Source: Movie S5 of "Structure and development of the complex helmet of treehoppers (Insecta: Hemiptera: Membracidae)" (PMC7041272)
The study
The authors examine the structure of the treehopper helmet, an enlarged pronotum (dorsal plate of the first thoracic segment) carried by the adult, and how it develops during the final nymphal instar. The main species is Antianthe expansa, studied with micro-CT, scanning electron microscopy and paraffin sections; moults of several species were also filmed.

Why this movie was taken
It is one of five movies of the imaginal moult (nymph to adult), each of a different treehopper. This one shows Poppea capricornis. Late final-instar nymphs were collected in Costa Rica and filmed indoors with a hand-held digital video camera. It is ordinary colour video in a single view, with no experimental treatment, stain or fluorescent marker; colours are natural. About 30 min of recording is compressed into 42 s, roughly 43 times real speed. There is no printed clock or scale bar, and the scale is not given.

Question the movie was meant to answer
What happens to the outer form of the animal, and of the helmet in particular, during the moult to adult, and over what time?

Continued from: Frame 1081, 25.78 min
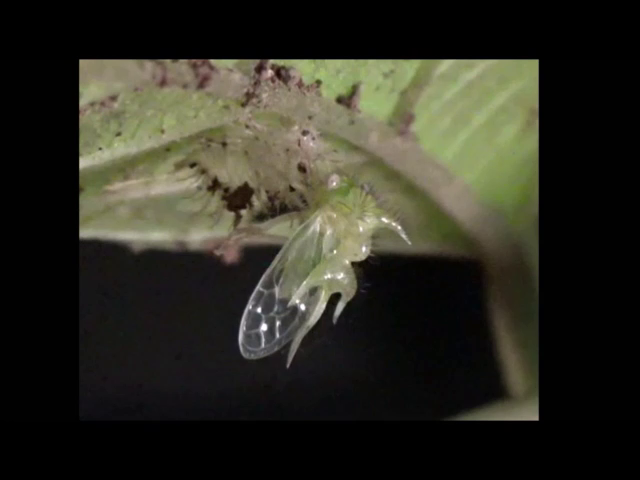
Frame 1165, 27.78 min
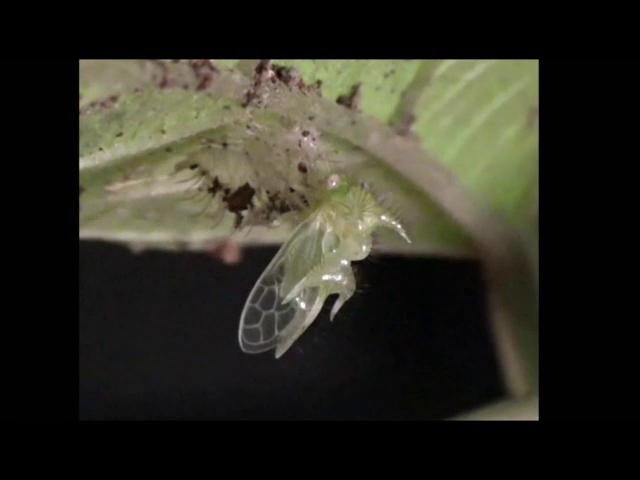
The near wing's membrane is now being drawn nearly flat. Over the first minute, the glints in its outer cells fade almost completely and leave a sharp network of veins, while the blade's outline and angle hardly change. This strengthens the flattening reading of the last note over a tilt. The two cuticle layers are probably coming together as fluid drains from between them; in cicadas the wing gains and then loses much haemolymph as its layers seal and it clears (PMC10113369). The bonding itself cannot be seen here. One bright spot persists near the overlying prong.

The posterior helmet keeps swinging toward the abdomen and wings, more slowly than before, while head and suprahumeral horn stay in place. The prong left clear of the wings does not lengthen, so this looks more like straightening at the soft waist than further inflation. The middle spine lies along the far wing's edge, a few bristles marking where it ends; the blade reaching beyond it is the far wing, whose slight opening makes the spine look broader.

In the last 20 s or so, the leg braced along the leaf margin is drawn from view, probably to take a new foothold. The cuticle remains pale, with no visible tanning.

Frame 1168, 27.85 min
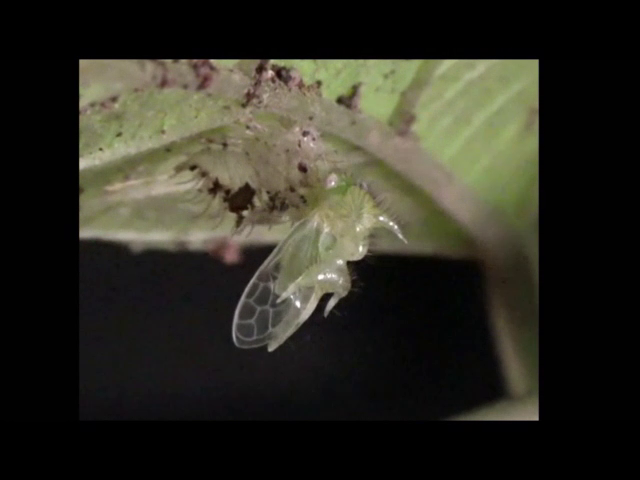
The adult tilts its whole body slightly, swinging its rear end toward the old skin within about 4 s; the helmet does not inflate. The wing tips and trident move further than the head, as in a pivot of about 2° near the head and forelegs, while leaf and exuvia stay put. The trident, near wing and far wing keep almost the same spacing, and the suprahumeral horn turns with them. This differs from the gradual swing of the posterior helmet in the last two notes, which changed its position relative to the head and horn.

Because the tilt follows the withdrawal of the leg along the leaf margin, the insect is probably shifting its weight onto a new foothold. Sway of the hanging body is also possible, as the feet are hidden.

The body parts keep their shape through the move, the near wing's vein network stays flat and sharp, and the cuticle is still pale.

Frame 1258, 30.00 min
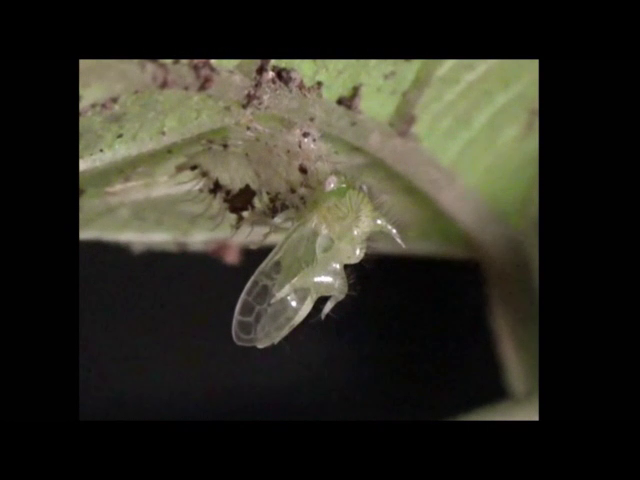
The adult is bringing its wings together beneath the helmet, closer to the folded resting position. The far wing's milky membrane spreads across the inner veins of the near wing, mostly after about 28.2 min, and the notch between their tips almost closes. The near wing's length and outer veins hardly change, so this is mainly overlap. Slow adjustment at the wing hinges is likely, although the far wing may also be flattening out of its edge-on fold. Brief whole-body jerks still interrupt the stillness at about 28.4, 29.2 and 29.9 min.

The posterior helmet is still being smoothed, probably by haemolymph pressure. Scattered glints on its swollen base merge into one broad highlight, and the base settles slightly further over the wings. The prong clear of the wings keeps its length; the middle spine, lying on the far wing, cannot be measured. The front pronotum keeps its radiating ridges, either unspread folds or adult relief.

The recording thus ends with the wings extended and the helmet's main projections established within half an hour, but the cuticle still pale. Visible tanning, which usually takes hours in insects, lies beyond it, so the final form cannot be judged.

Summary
The adult *Poppea* leaves the nymphal skin with its new cuticle already made but folded and untanned. Haemolymph pressure, muscle and probably swallowed air would then unfold it. The soft pronotum bulges from the old skin by 0.7 min, the head clears by 2.6 min, a wing by 4.9 min and legs by about 6 min, when a suprahumeral horn is already a smooth curve. The adult hangs head-down until about 10.8 min, perhaps while its legs stiffen, but moves its legs in brief bouts. It then flexes up, grips and pulls its abdomen free by 13.3 min. At 13.17 min the suprahumeral horns and posterior spines are drawn out, but the wings are small, curled pads. The wings lengthen steadily from about 13.3 to 19.4 min, and their membranes flatten by about 27 min. Mainly from about 23.5 min the posterior process rolls and swings back over the wings, its prongs part into a trident and its base becomes smooth and round. By 30 min the wings largely overlap beneath it. All parts are still pale, so any hardening cannot be judged.

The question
The movie answers it partly. The helmet changes from a compact, bristly, creased pronotum to a form with horns, a waist, a swollen base and a trident within 30 min, too fast for growth of new tissue. The horns and spines are out by 13.17 min and do not measurably lengthen later, while the base is still short and lumpy at 21.91 min and rounded at 30.00 min. The middle spine cannot be measured after about 25.4 min, when it lies on the far wing. Early steps are hard to read, and body turns hide true lengths. One animal in a single view, without a scale, cannot give volumes or show internal folds, and filming ends before visible tanning. The timing of the final form therefore stays open.

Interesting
First, the helmet seems to expand in stages: horns and spines early, wings next, posterior base last. The companion films of *Umbonia* and *Cladonota* also show the posterior helmet extending after the wings, so the late step may be general. Haemolymph may be routed to each part in turn, or the base cuticle may soften later. I am fairly sure of the order, but not the cause. Micro-CT of animals fixed at intervals, pressure recording or ligation of the helmet base would test it.

Second, from 19.4 min the animal makes abrupt movements roughly every 0.8 min to the end. The early ones swing the wings (20.3, 21.0 and 22.0 min) without lengthening them; later ones jerk the whole body. The leaf stays still, so this is not camera motion, and the spacing suggests a motor rhythm more than air currents, although the regularity is only moderate. The jerks could hold the blades apart, reset the grip or raise pressure for the helmet. Muscle and pressure recordings in still air would separate these.

Third, the near wing's membrane bulges between veins at 21.91 min and is flat by 30.00 min. In cicadas, wings fill with haemolymph within 40 min, then lose it as the layers seal (PMC10113369). Similar draining is a guess here; the flattening is likely real, although tilt contributes. Sections of wings fixed at both stages, with tracer dye in the haemolymph, would test it.

